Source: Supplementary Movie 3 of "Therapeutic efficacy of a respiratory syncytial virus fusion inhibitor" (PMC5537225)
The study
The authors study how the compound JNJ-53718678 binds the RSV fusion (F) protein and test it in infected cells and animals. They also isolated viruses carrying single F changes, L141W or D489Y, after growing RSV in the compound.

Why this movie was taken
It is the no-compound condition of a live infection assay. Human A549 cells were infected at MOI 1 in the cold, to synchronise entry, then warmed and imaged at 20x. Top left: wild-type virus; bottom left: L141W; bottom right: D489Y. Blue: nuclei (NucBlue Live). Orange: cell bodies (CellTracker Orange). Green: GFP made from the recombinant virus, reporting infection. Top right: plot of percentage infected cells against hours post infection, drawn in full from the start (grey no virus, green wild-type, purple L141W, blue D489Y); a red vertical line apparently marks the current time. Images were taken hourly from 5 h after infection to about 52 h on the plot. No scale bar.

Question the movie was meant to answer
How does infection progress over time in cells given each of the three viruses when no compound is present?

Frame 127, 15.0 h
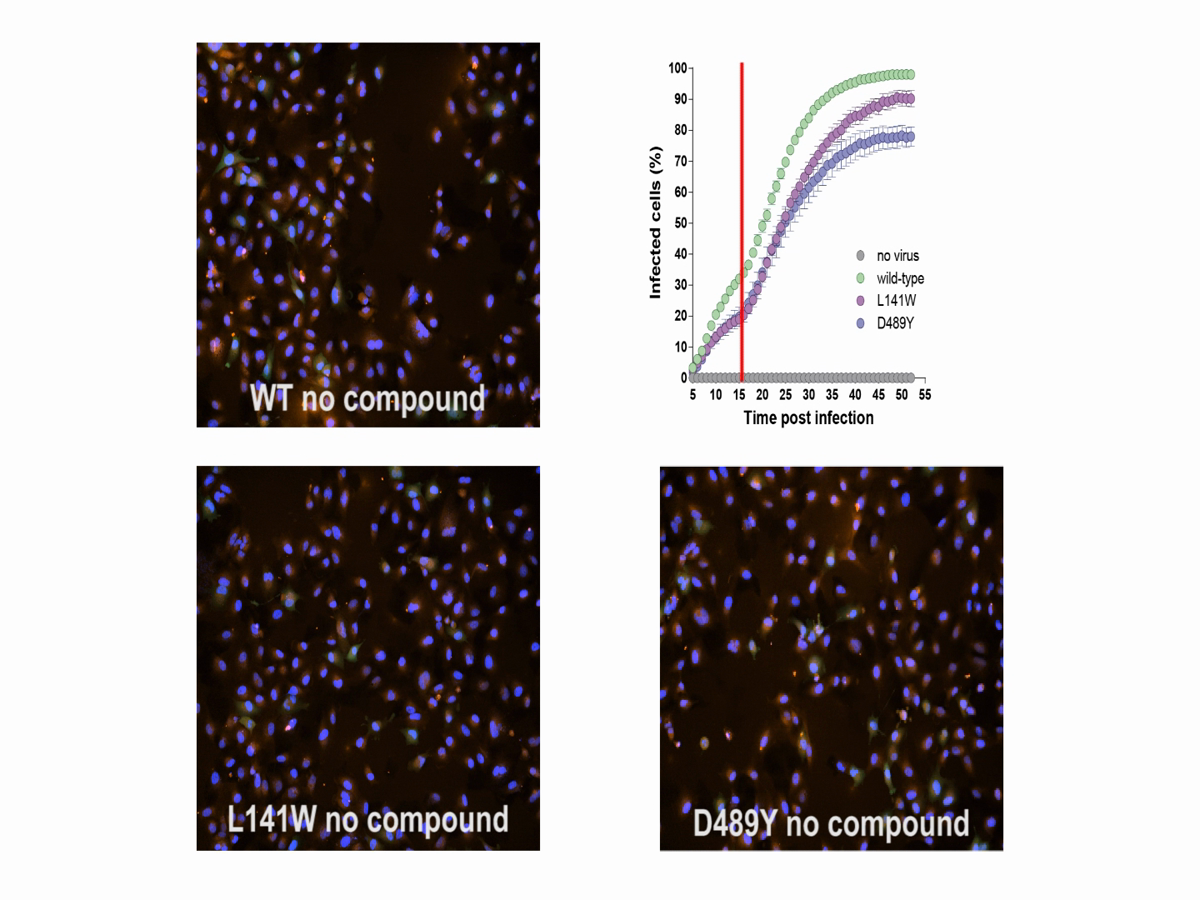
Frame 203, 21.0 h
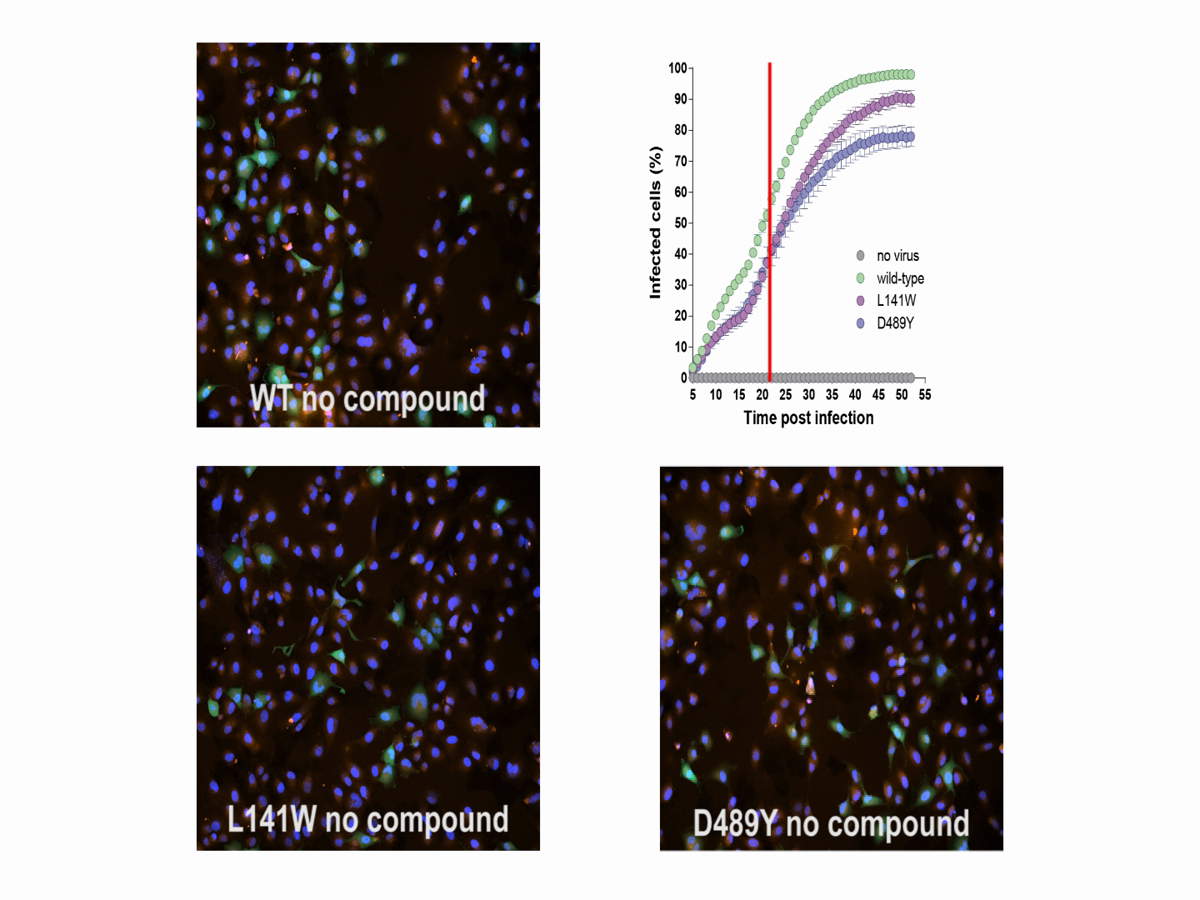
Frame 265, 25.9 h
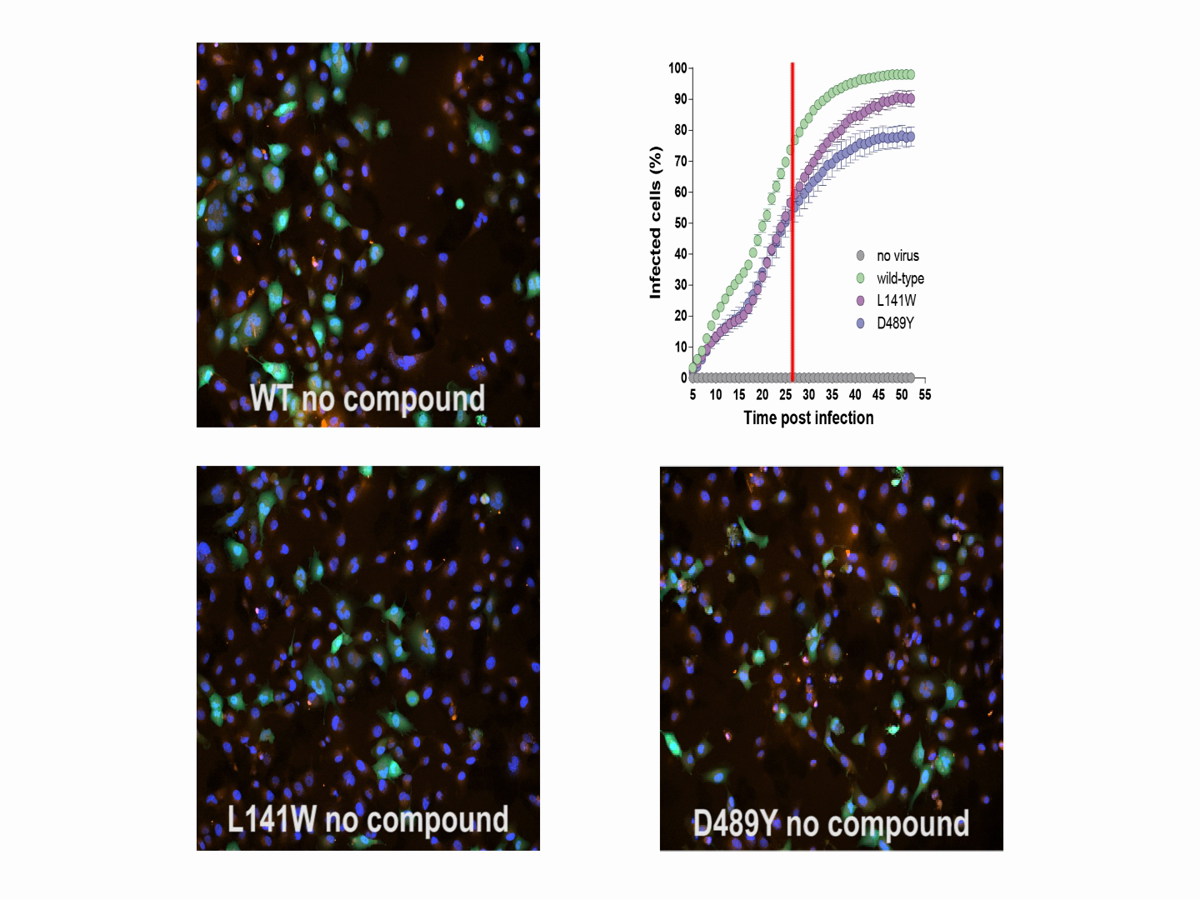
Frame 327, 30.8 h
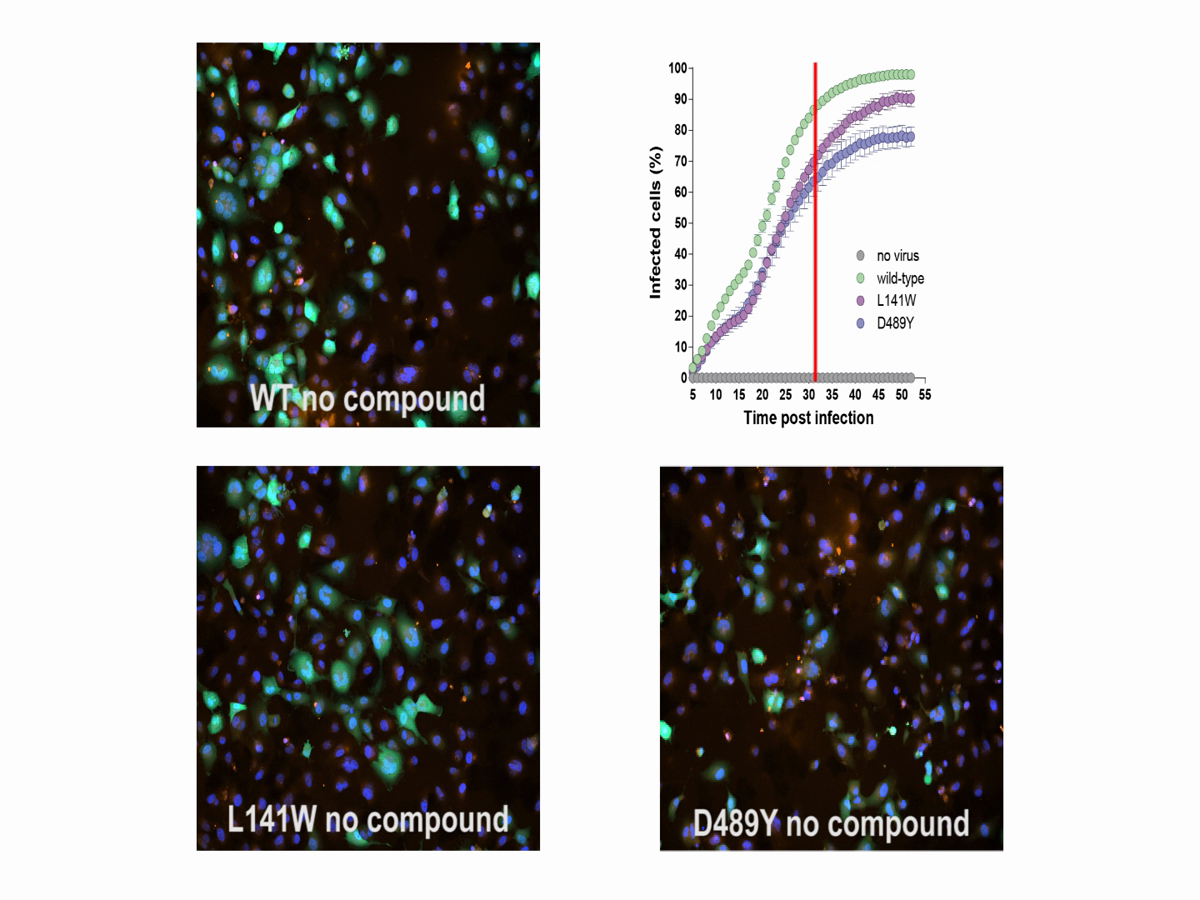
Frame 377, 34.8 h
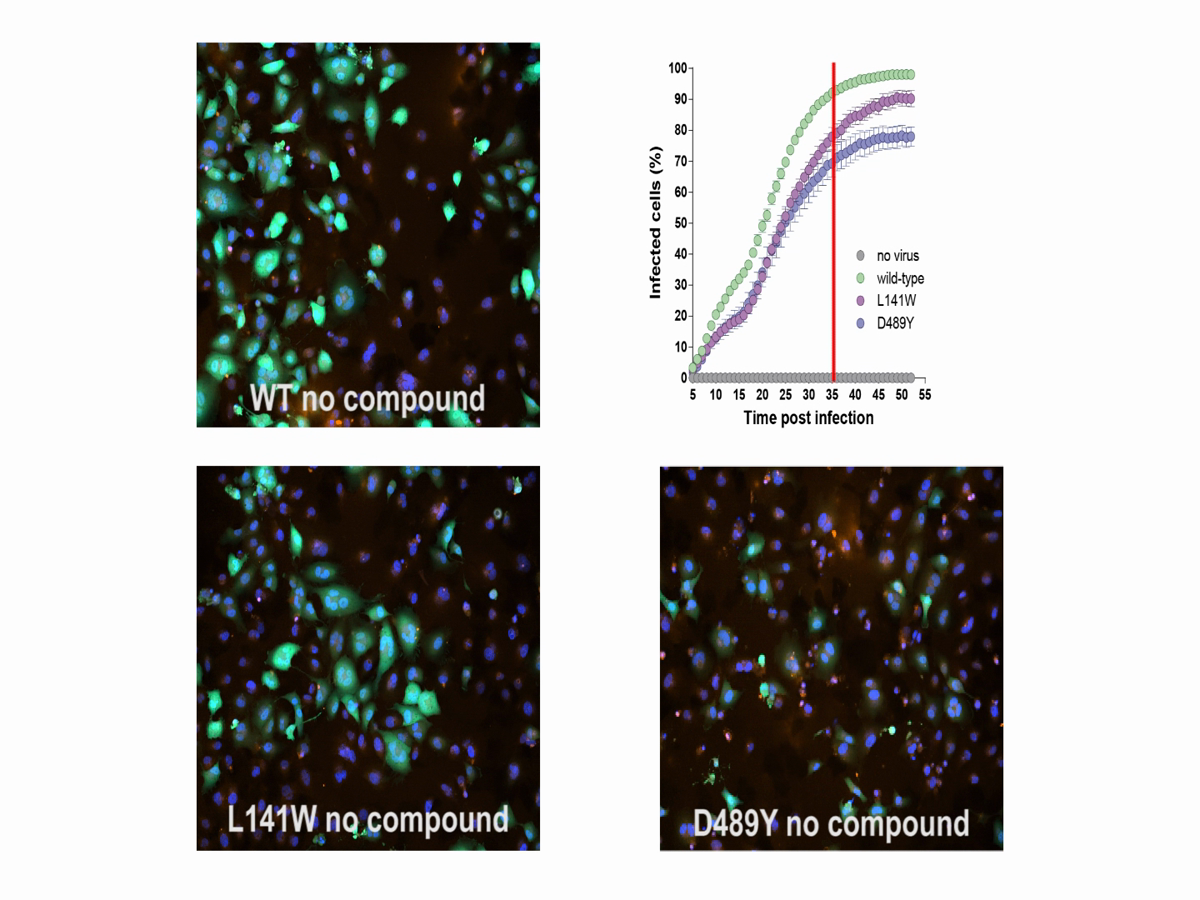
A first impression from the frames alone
The earliest clear fusion occurs with D489Y, in a body with almost no reporter. Seen: two separate nuclear groups meet at about 19-20 h and form one rosette by 21 h. It grows to about eight or nine nuclei with barely detectable GFP, then is lost between 24 and 25 h. Convincing wild-type rosettes come later and contain clearer GFP. Inference: D489Y F may fuse cells at low expression, or trigger too readily. A trigger-prone F could also inactivate virions and destroy infected cells early, which would link strong fusion to the lowest plateau. Alternatives: an uninfected cell clump, reporter diluted among uninfected partners, or chance in one field.

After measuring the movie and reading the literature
Early dim fused cell seen with D489Y RSV
In the D489Y field two groups of nuclei merge into one giant cell before its green infection reporter is measurable, and the reporter appears over the next hours; the same dark-then-green order is seen with L141W, so it is not evidence that D489Y alone fuses cells unusually early or easily.

The decisive tests cannot be run on these movies: fusion onset over many fields, surface F staining, content mixing and F stability. What can be checked came out partly for the observation and against the D489Y-specific reading.

RSV fuses infected cells with their neighbours, so giant cells are expected. In the D489Y field a real one forms. About three nuclei come to share a cytoplasm at 17 h, and a second group joins at 19-20 h. Nuclear area roughly doubles. At 25 h the body is gone and debris with nuclear fragments lies nearby; death is inferred from that.

Its reporter is dark only at first. Cytoplasmic green lies within the range of a nearly uninfected field until 19 h, reaches the edge of it at 20 h, then climbs to 16 units by 24 h. This equals syncytia in L141W and in D489Y with compound, and is below wild-type ones measured later.

A second rosette in the same D489Y field joins by 21-22 h and becomes measurably green only at 24-25 h. So joining preceded visible green in two of two D489Y rosettes followed without compound. That part of the reader's idea is stronger than one event. However, two L141W bodies also go from dark or dim to green, so the order is not special to D489Y. The second D489Y rosette survives to at least 35 h, so rapid loss is one of two.

The claim of earliest fusion is a single event in one field per virus. Clear wild-type multinucleate bodies are measurable from 21-23 h and L141W places three nuclei in one green body at 18-19 h, though they part again. A wild-type cell has clustered nuclei at 5 h and never turns green, so dark clusters alone do not prove viral fusion.

Lagging or diluted reporter explains this simply. With compound, a bright cell is seen merging into a dark multinucleate one, its green spreading and dimming. For the target no donor was found, so the cause is untested.

The chain to early death and a low plateau is unproven: nuclei decline late in L141W too. The source paper reports only lower propagation. D489Y F is already known to make syncytia, even with inhibitor; hyperfusion is described for K394R and D489E. What remains new is the hourly order in two events. Ordinary fusion: about 75%. D489Y-specific low-threshold fusion: about 7%.

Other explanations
1. D489Y F fuses at low expression or triggers too readily; about 7%. For: joining at 16-17 h and 19 h precedes measurable GFP, and a second D489Y rosette is dark for about two to three hours after joining; D489E at the same residue is described as hyperfusogenic. Against: L141W shows the same order; two events in one field; the needed tests (onset across many fields, surface F staining, content mixing, F stability) cannot be run on these movies.
2. Pre-existing multinucleate or clumped cells; about 13%, mainly for the early joinings. For: a wild-type cell has clustered nuclei at 5 h and stays dark to 25 h; an L141W cluster gathers at 15-17 h and disperses. Against: the target groups join, stay joined and turn green.
3. Chance field: one of two fields per well is shown, with unequal density. Compatible with all readings.
4. Imaging artefact; under 3%. Blended frames avoided and neighbours continuous.
Early death causing the low plateau: unproven. Counted nuclei fall late in D489Y (157 at 26 h to 128 at 50 h) and D489Y+compound (139 to 97), but also in L141W (192 to 161) and less in wild-type (162 to 149). Fusion biases these counts.

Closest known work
Nearest opened: PMC11389407: D489Y F makes many syncytia, also with JNJ-53718678. Same: D489Y F fuses cells and resists the inhibitor. Differs: cell-cell fusion assay, no hourly virus reporter; its highly fusogenic variant is K394R. Left as new: only the hourly order, nuclei joined before measurable GFP, in two D489Y events of one field.
PMC8475503 (opened): K394R destabilises prefusion F, raises fusion, lowers fitness; adding it to D489Y raises fusion over D489Y alone. D489Y is listed as hindering the inhibitor-binding rearrangement, D489E as altering triggering.
PMC7150754 (opened): review; D401E and D489E destabilise F, with hyperfusion. Primary paper not opened.
PMC12863690 (opened): D489Y leaves ziresovir affinity unchanged; no fusion timing returned.
PMC3288005 and PMC9006923 (opened): A549 infection; nothing relevant on syncytia returned.
PMC3749528 (abstract only): F on infected cells fuses neighbours.

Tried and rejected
A linked-nuclei counter missed the target, so its silence was discarded. A blob-area detector finds the target but also flags crowded nuclei and misses four-nucleus rosettes at some hours, so it was not used to rank viruses. The wild-type cluster at (276,325) is multinucleate at 5 h and stays dark; the L141W cluster at (40,75) disperses; wild-type (88,65) is a bright cell lying over dark nuclei: none counts as a new fusion. My earlier wording that fast collapse was typical was narrowed after the second D489Y rosette survived. The 0.45 bleed-through factor is slightly low (median 0.50 in WT+compound), so early green is if anything overestimated.

